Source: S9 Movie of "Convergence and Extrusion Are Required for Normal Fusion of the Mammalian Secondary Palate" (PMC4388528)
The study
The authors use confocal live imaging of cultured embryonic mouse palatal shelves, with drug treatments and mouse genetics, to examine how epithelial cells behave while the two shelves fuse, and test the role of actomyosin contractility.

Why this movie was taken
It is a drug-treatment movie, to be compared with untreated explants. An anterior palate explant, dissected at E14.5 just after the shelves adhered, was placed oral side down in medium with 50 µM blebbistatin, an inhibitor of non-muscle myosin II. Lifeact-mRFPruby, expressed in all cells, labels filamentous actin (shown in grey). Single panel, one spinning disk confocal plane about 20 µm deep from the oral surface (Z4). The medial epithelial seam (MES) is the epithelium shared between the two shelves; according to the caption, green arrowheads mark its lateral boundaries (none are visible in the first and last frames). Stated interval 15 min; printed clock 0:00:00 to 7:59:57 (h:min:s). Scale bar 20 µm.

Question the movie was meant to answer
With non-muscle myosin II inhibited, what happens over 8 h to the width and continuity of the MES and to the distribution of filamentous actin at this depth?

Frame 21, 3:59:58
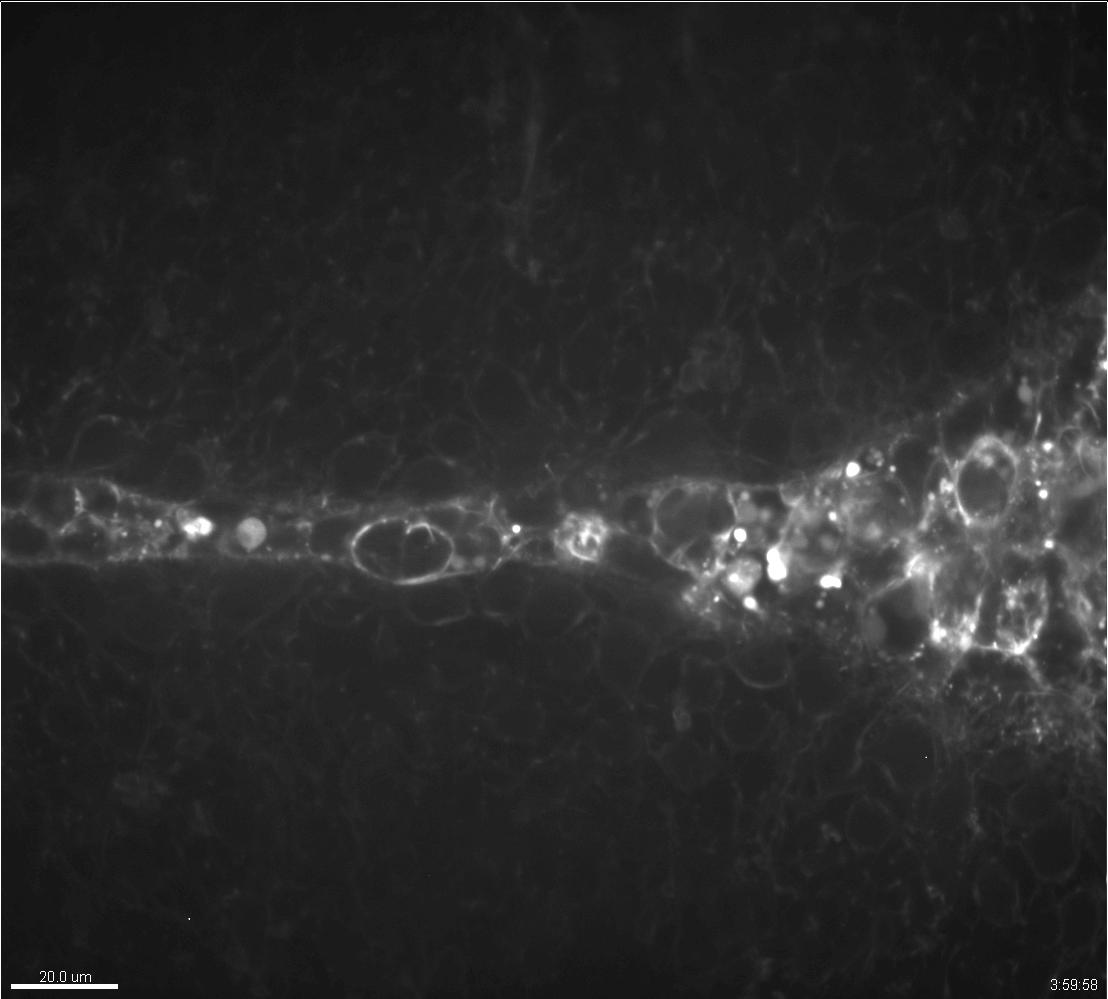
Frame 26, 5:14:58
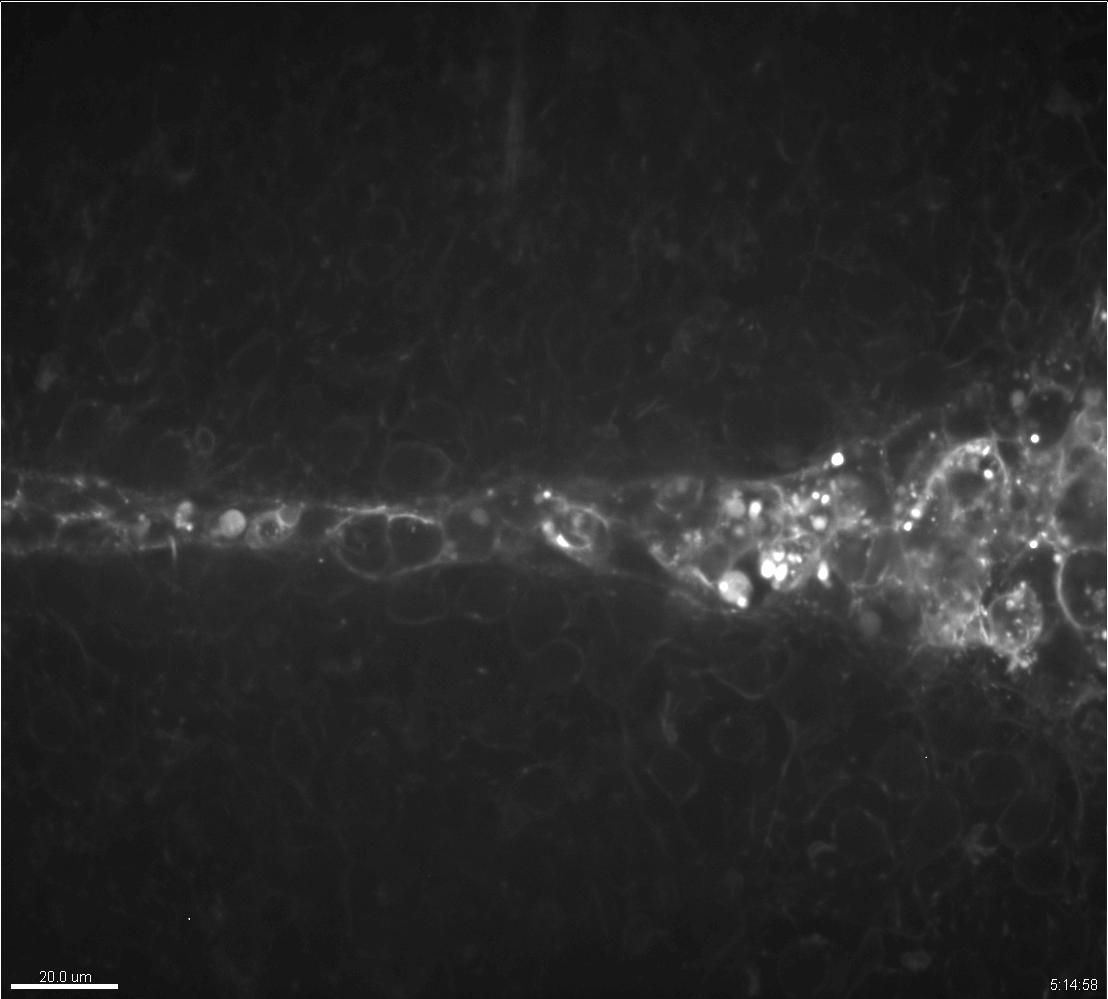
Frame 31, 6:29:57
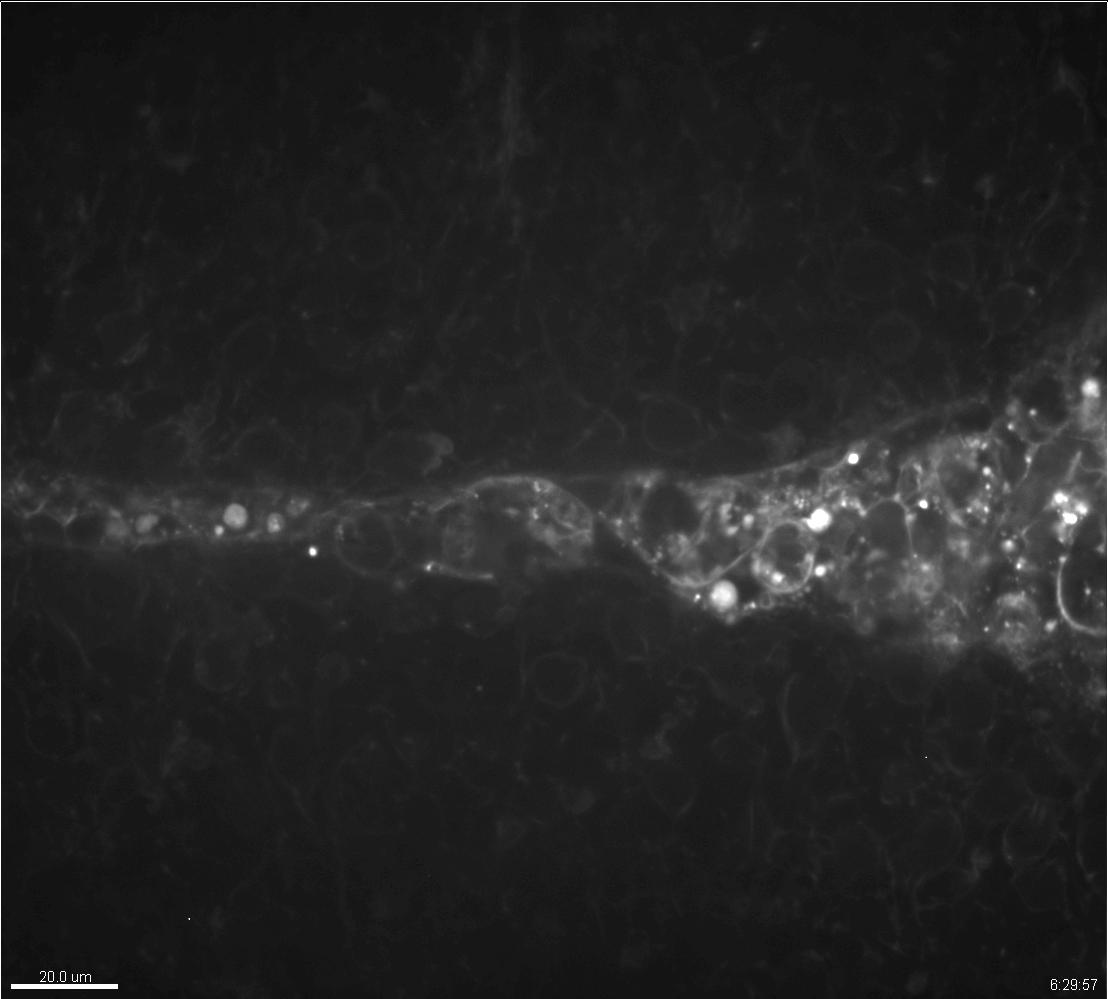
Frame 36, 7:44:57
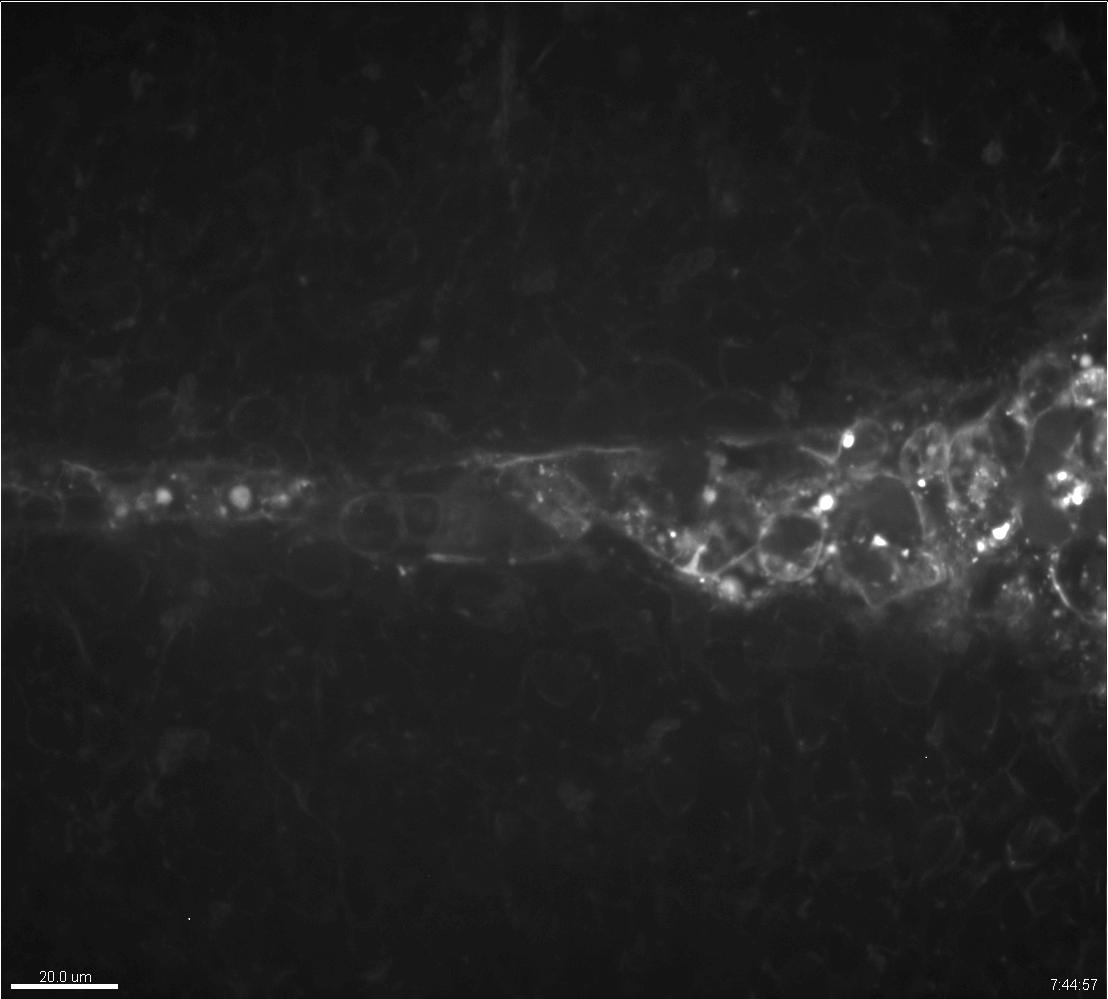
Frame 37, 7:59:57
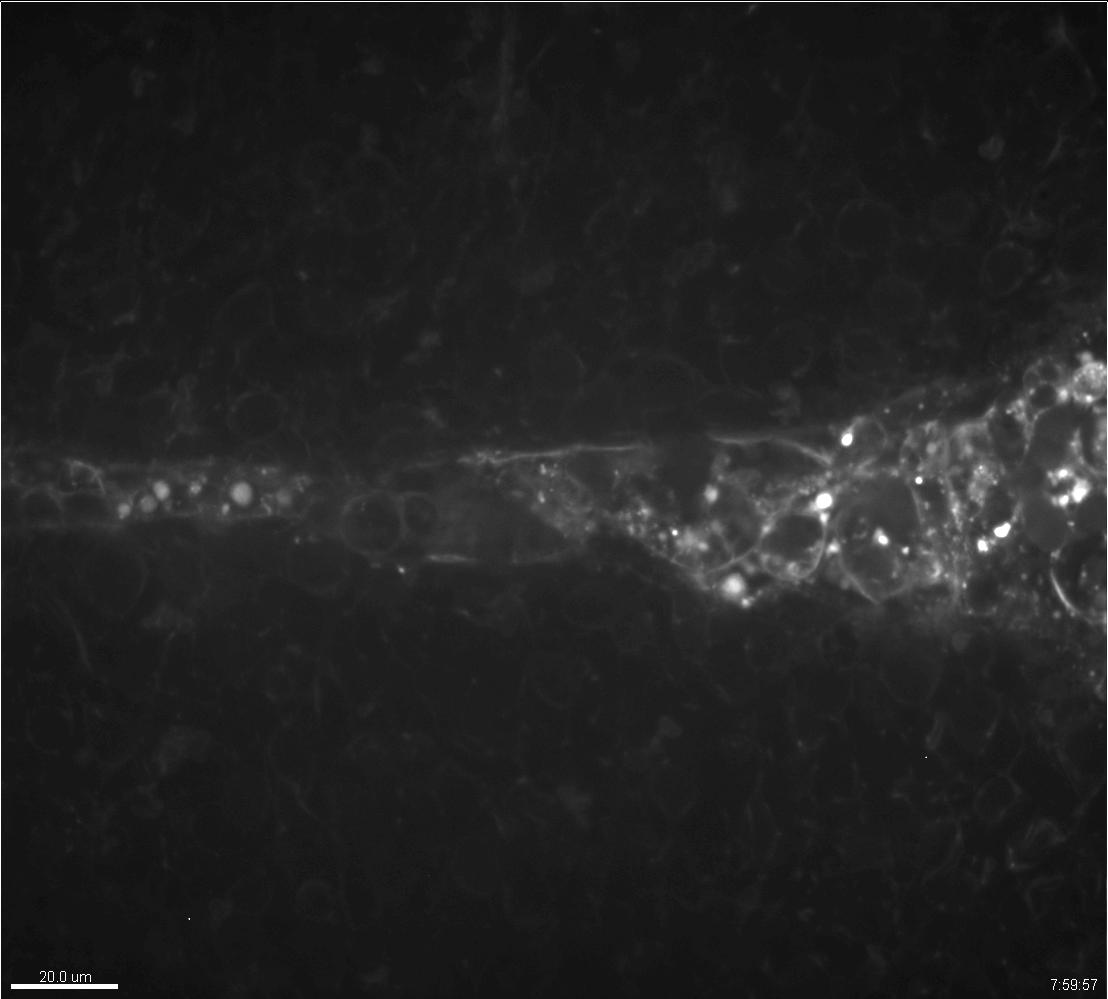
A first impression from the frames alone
A segment spanning the seam loses most of its cortical actin, possibly a stalled or hidden break. Seen: from 5:44:58 the strong outlines of the oval ring and neighbouring cell give way to faint, round compartments. By the last frames the seam has three zones: a thin chain rich in bright bodies, a dim swollen segment, and an actin-rich wedge. The dimming is much stronger here than in the zones on either side, so uniform bleaching does not explain it. Known from the study's untreated explant: breakage starts at a constriction between epithelial islands. Inference: the seam may be dividing into islands without the bridge being pulled apart, either because low-tension cells still connect them or because mesenchymal cells already occupy part of the segment. Lifeact in all cells cannot tell these apart, so 'no break' is least secure here.

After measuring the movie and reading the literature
Two seam cells lose their actin outline
In one mouse palate explant with its motor protein myosin II blocked, a pair of rounded cells in the narrow tissue seam lost about half of their actin signal within 90 minutes beside a large spreading neighbour, but the cells stayed outlined and no hidden break in the seam was found.

What cannot be tested comes first. Lifeact in all cells cannot show epithelial identity, adhesion or viability, plane Z3 is not supplied, and this is one site in one explant. The cause of what follows is therefore inference.

The reader saw something real but described two things as one. An oval pair of rounded cells in the narrow seam loses about half its actin signal between 4:45 and 6:15 (ratio 0.45), while the chain, the neighbour and the wedge keep 0.81-0.87. Bleaching and its correction would not do that locally. The outline does not broaden and stays visible to the end. Most of the loss is over by frame 30; the later decline is shared. Such a steep loss is rare but not unique: 1 of 44 windows in each of the three blebbistatin planes, 0 of 44 in the DMSO control S7.

The neighbour behaves differently. Over frames 27-31 it spreads left across about 30 µm, hazy, with bright lines along both edges. It loses no more actin than the other zones.

Is it a stalled break? In S7 at the same depth a neck narrows, island tips separate and a gap opens. Here neither neck nor tips appear, and outlined cells still fill the site. A midline-following test finds the S7 gap at frames 48 and 52 and no low-detail stretch in S9 frames 33-37, although it catches the final S7 gap only weakly. An earlier fixed-band version went the other way, giving gap-like detail at x320-440, so a local division is unlikely rather than excluded. S8, S9 and S11 are planes of one explant, with matched drift within 2-3 px per 30 min against 25 px for S7. At Z2, 15 µm nearer the oral surface, the same stretch is filled with actin-rich cells at 8 h; that does not prove continuity at Z4.

The simplest reading is a local change of state in two rounded cells, possibly with partial cover by the neighbour or partial exit from the plane. Drug damage is plausible: large hazy bodies appear in the other treated planes, uncounted, and blebbistatin has known long-term toxicity.

The paper reports a thinner, unbroken seam. Fig 5 shows the ring bright at 4 h and weaker at 6 h without comment; S2 Fig shows a persistent treated seam in histology only. The nearest other paper, PMC9188751, describes breaks and trails, not this. What is left as new is one dimmed cell pair.

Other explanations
1. Stalled or hidden break at Z4 (about 10%). FOR: fixed-band fine detail at x320-440, frame 37, as low as the S7 gap. AGAINST: the midline-following test, which finds the S7 gap, finds none in S9 frames 33-37; outlined cells still fill the site; no neck or separating island tips, which S7 shows; Z2 is continuous. Caveats: the same test returns only one low bin at S7 frame 56, where the gap is plain to the eye, so its sensitivity is limited, and isolated single low bins occur in intact seam.
2. Mesenchymal cells moved in (about 5%). FOR: final outlines are nearly as faint as mesenchymal ones. AGAINST: the left compartment stays in place and is not seen to be replaced. Identity untested.
3. Partial exit from the plane, or cover by the neighbour (about 20%; may combine with the best explanation). FOR: one plane; the seam moves about 16 px late; the right compartment is overlapped at frames 28-30. AGAINST: outline not broadened.
4. Bleaching or the paper's whole-movie correction as cause of the local loss (under 5%). AGAINST: 0.45 beside 0.81-0.87. It may explain the shared decline after frame 30.

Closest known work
Nearest: PMC4388528 (source, opened): the same movie; reports a thinned, unbroken seam without cables. What is left as new is only the local loss of outline in one cell pair.
PMC9188751 (passages opened): small seam breaks become trails and islands; actin enriched at trail edges; Myh9/Myh10 loss disperses the epithelium and lowers apoptosis. Same: NMII disrupted in palate seam. Differs: genetic loss, epithelial label; those passages do not report seam cells losing cortical actin in place.
PMC6562562 (passages opened): K14-GFP unpaired shelves; no blebbistatin or Lifeact in the passages read.
PMC4886532 (passages opened): blebbistatin is cytotoxic in long experiments, phototoxic below 500 nm and precipitates above 10 µM. Relevant to 50 µM for 8 h; not palate. The source lists 488 and 561 nm excitation; whether 488 nm was used on this explant is not stated.
PMC9577410: abstract opening only, not a match.

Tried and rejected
Bleaching as cause of the ring's loss: rejected by zone ratios. Whole-plane defocus: width stable. Texture correlation to prove S9 and S11 are one explant: mostly failed at 15 µm separation; matched drift with a control null succeeded. Fixed-band gap test suggested a gap-like level; the midline-following version did not, so the result depends on the band and normalisation. Mean seam excess did not separate the S7 gap cleanly because of haze. The steep S8 losses in the overlapping-window scan lie at the open wedge with mobile rounded cells and were not counted as repeats. A check returned nothing and was redone as a check.

